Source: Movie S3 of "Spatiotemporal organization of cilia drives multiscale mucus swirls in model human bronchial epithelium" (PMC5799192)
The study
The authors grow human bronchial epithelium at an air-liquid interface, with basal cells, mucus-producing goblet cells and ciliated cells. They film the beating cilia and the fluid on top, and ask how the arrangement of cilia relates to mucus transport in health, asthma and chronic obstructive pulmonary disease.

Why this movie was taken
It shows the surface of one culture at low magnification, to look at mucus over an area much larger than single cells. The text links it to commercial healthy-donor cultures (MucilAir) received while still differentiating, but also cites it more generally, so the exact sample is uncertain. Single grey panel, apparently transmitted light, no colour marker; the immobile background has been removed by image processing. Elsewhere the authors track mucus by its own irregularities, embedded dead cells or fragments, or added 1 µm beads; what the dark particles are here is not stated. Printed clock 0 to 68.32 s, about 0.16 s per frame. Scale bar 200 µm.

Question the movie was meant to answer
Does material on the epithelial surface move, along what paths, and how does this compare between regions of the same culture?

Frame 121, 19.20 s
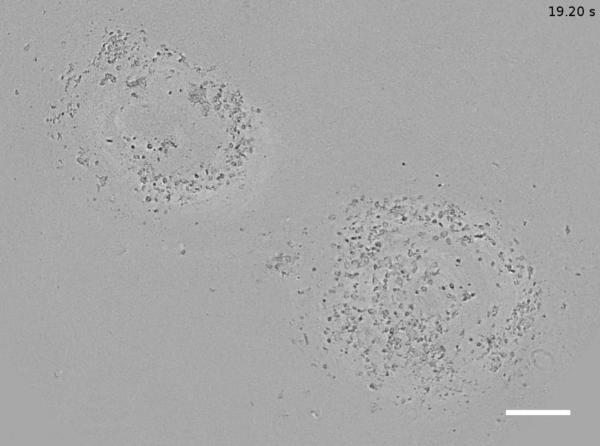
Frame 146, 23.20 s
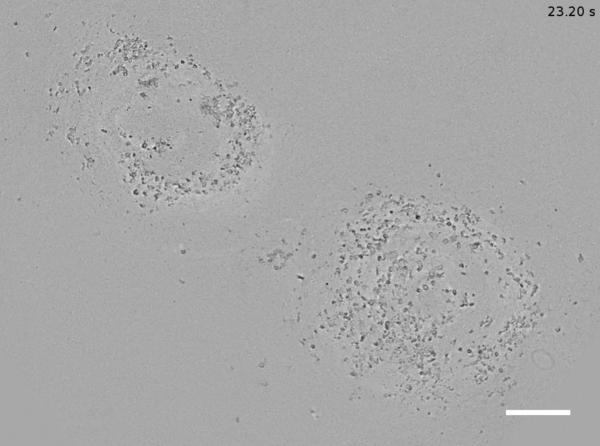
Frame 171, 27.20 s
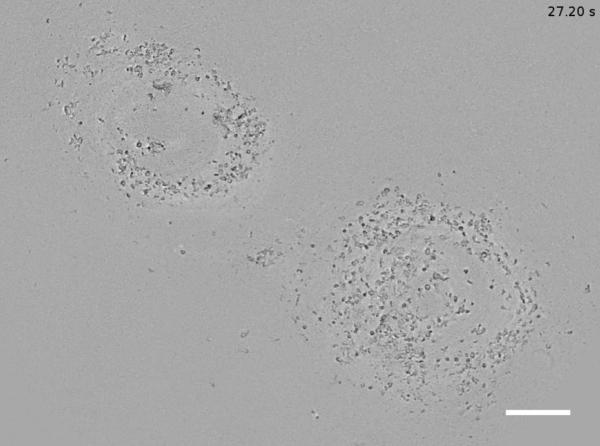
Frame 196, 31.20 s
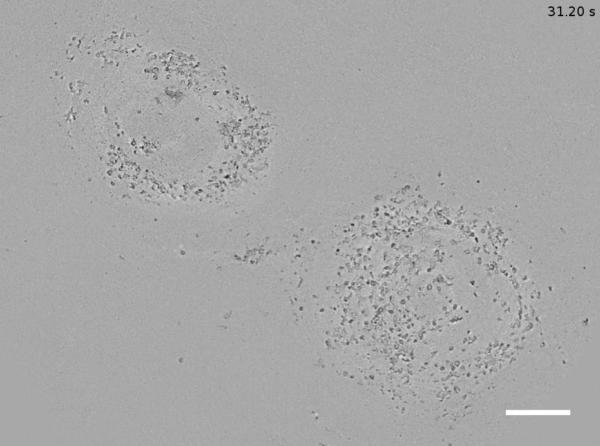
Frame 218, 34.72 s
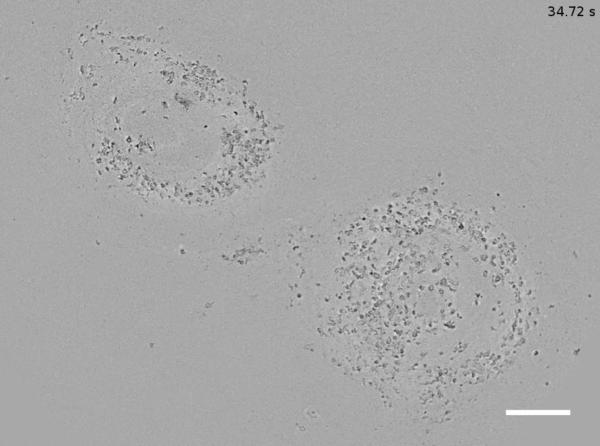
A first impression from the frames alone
The clump stretches far less than the flow it crosses: a possible in-place test of mucus elasticity. Seen: the clump speeds up from about 7 to over 20 µm/s between roughly 19 and 49 s, but lengthens only from about 125 to 175 µm. It is then slightly shorter, about 155-160 µm, at 56 s. Established: in steady flow, unconnected particles strung along one path spread in proportion to local speed, so a near threefold speed gain should stretch the train nearly threefold. Inference: a roughly 1.4-fold stretch suggests that a mucus network holds the clump together, and the later shortening could be weak elastic recoil. Small fragments behind it fall back, as unlinked material should. The notes describe the stretching but not this mismatch. Caveats: the clump did not lie exactly along one path at first, its ends are ragged, and bending around the swirl can shorten its apparent length.

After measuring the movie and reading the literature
Mucus clump's modest stretch needs no elasticity
In the one clump available, end-to-end length grew less than speed mainly because it began sideways in a stream that was itself changing, and tracked particles inside it stretched about as much as loose particles around it.

Limits first: this is one clump in one movie. There is no mucolytic treatment, no second event and no map of the cilia beneath, and few loose particles travel beside the clump.

Two mucus swirls turning in the same sense meet at a saddle. A clump of dark debris leaves it and runs under the upper-left swirl. The first reader saw nearly threefold acceleration but only about 1.4-fold lengthening, and suggested an elastic network with slight recoil.

The raw description largely holds. Speed rises from about 5 to 20-21 µm/s; outline length goes from 110 to about 180 µm by 48 s, then 157 µm at 56 s.

The benchmark fails. Stretch equals speed gain only in steady flow, for a train lying along one path. At 19 s the clump is nearly round, its weak long axis about 65 degrees off its travel, which meets one of the reader's own conditions for refutation. The lane is not steady either: loose particles crossing one point go from 10.3 to 19.0 and back to 6.5 µm/s, with a rise and fall at 3 of 3 positions, although only two tracks carry the peak. The swirl bodies vary less. About a third of the clump's acceleration between 31 and 50 s comes from its internal speed gradient; the rest moves both ends together.

The fair comparison is with loose particles at the same time. They predict a stretch of 1.69-1.86 at 34.6 s and 1.56-2.25 at 52 s over 14 analysis settings. Image registration of the clump gave 1.50 at 34.6 s, below all 14, which counted against my reading. I therefore tested the method on 68 usable patches of ordinary swirl mucus: it recovers only about three quarters of the along-axis strain measured from tracks. Tracks inside the clump give 1.60 [1.44-1.88] at 34.6 s and 2.20 [1.92-2.89] at 52 s, overlapping the loose particles. A small residual, and lower pair slopes in the clump, leave room for mild cohesion. Cohesion would not show elasticity.

Recoil is not shown. Track-based stretch does not fall after 50 s in any of three windows, and the outline shortens as the clump separates from a stuck object that had merged with it.

The source paper treats mucus as rigid-like. Its six figures and supplement do not measure clump deformation; Fig. S4 only projects the paths. Real stretch and recoil is known for anchored strands in cystic fibrosis pig airways, with a chemical test (PMC9060506). Neither other movie opened has a matching corridor.

Conclusion: the mismatch mostly reflects a wrong baseline. The brief surge in the lane is seen; its cause is untested.

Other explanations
1. Cohesive network giving a small real resistance (about 25%). For: clump pair-rate slope 0.43-0.49 [-0.17 to 0.93] against 1.1-1.2 [0.7-1.8] for free pairs in the exit zone; free pair 1453-1478 stretched 1.59 where clump registration gives 1.27; registration deficit at 34.6 s in 14 of 14 settings. Against: registration is biased low by about a quarter; 2 of 3 particle pairs inside the clump stretched more than its registration (1.26 against 1.08, 1.40 against 1.28; third 1.01 against 1.04); track-based stretch overlaps free flow. Of 4 purely free pairs, 3 match or exceed the clump, only 1 clearly, and 1 collapses at the stuck object. Cohesion would not itself show elasticity.
2. Elastic recoil after 49 s (about 5%). For: outline shortens; registration slips 2.12 to 2.02. Against: track-based stretch does not fall in 3 of 3 windows; the outline is contaminated by the stuck object.
3. The clump tows its lane (about 15-20%, untested). For: surge timing. Against: two tracks carry the peak; a ciliary change or different lanes and heights would look alike.
4. The stuck object slows nearby particles (about 20%, contributor): the 1478-2448 lag falls to 1 frame there.

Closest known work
Nearest opened: PMC9060506 (passages). Anchored mucus strands in cystic fibrosis pig airways stretch under cilia and recoil abruptly; a reducing agent abolishes recoil. Same: stretch and recoil used as a sign of mucus elasticity in place. Differs: anchored gland strands, true reversal, chemical test. Nothing about elasticity is left as new here; what remains is a method caution (time-varying flow and oblique start) and an unexplained lane surge.
PMC5799192 (source, opened): same swirls, no deformation measured.
PMC7242329 (passages): swirls from hydrodynamic alignment of cilia; no material strain test in the passages read.
PMC8620232 (keyword search only matched references): goblet-cell mucus threads.
PMC4975472 (not opened; abstract opening): viscoelastic model of swirling culture mucus.
A check, a search on strain tracking in cultures, returned no matching measurement.

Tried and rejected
Advection of the clump mask in time-averaged fields predicts 115 px against about 56 px observed at frame 309, even from the clump's own particles; rejected as a test because the lane is not steady.
Pair classes in a check had a boolean-addition error, corrected in a check.
Wide-window gradients mix curved and changing flow; replaced by checks.
Registration-only comparison suggested an early deficit of about 30% in log strain; mostly withdrawn after a check showed the method reads low on real swirl material, although it passed the synthetic check.
Small ellipses in a check lost up to 3 of 20 steps (too few free tracks); kept in the range but weak.
Mask length as a recoil measure: contaminated.

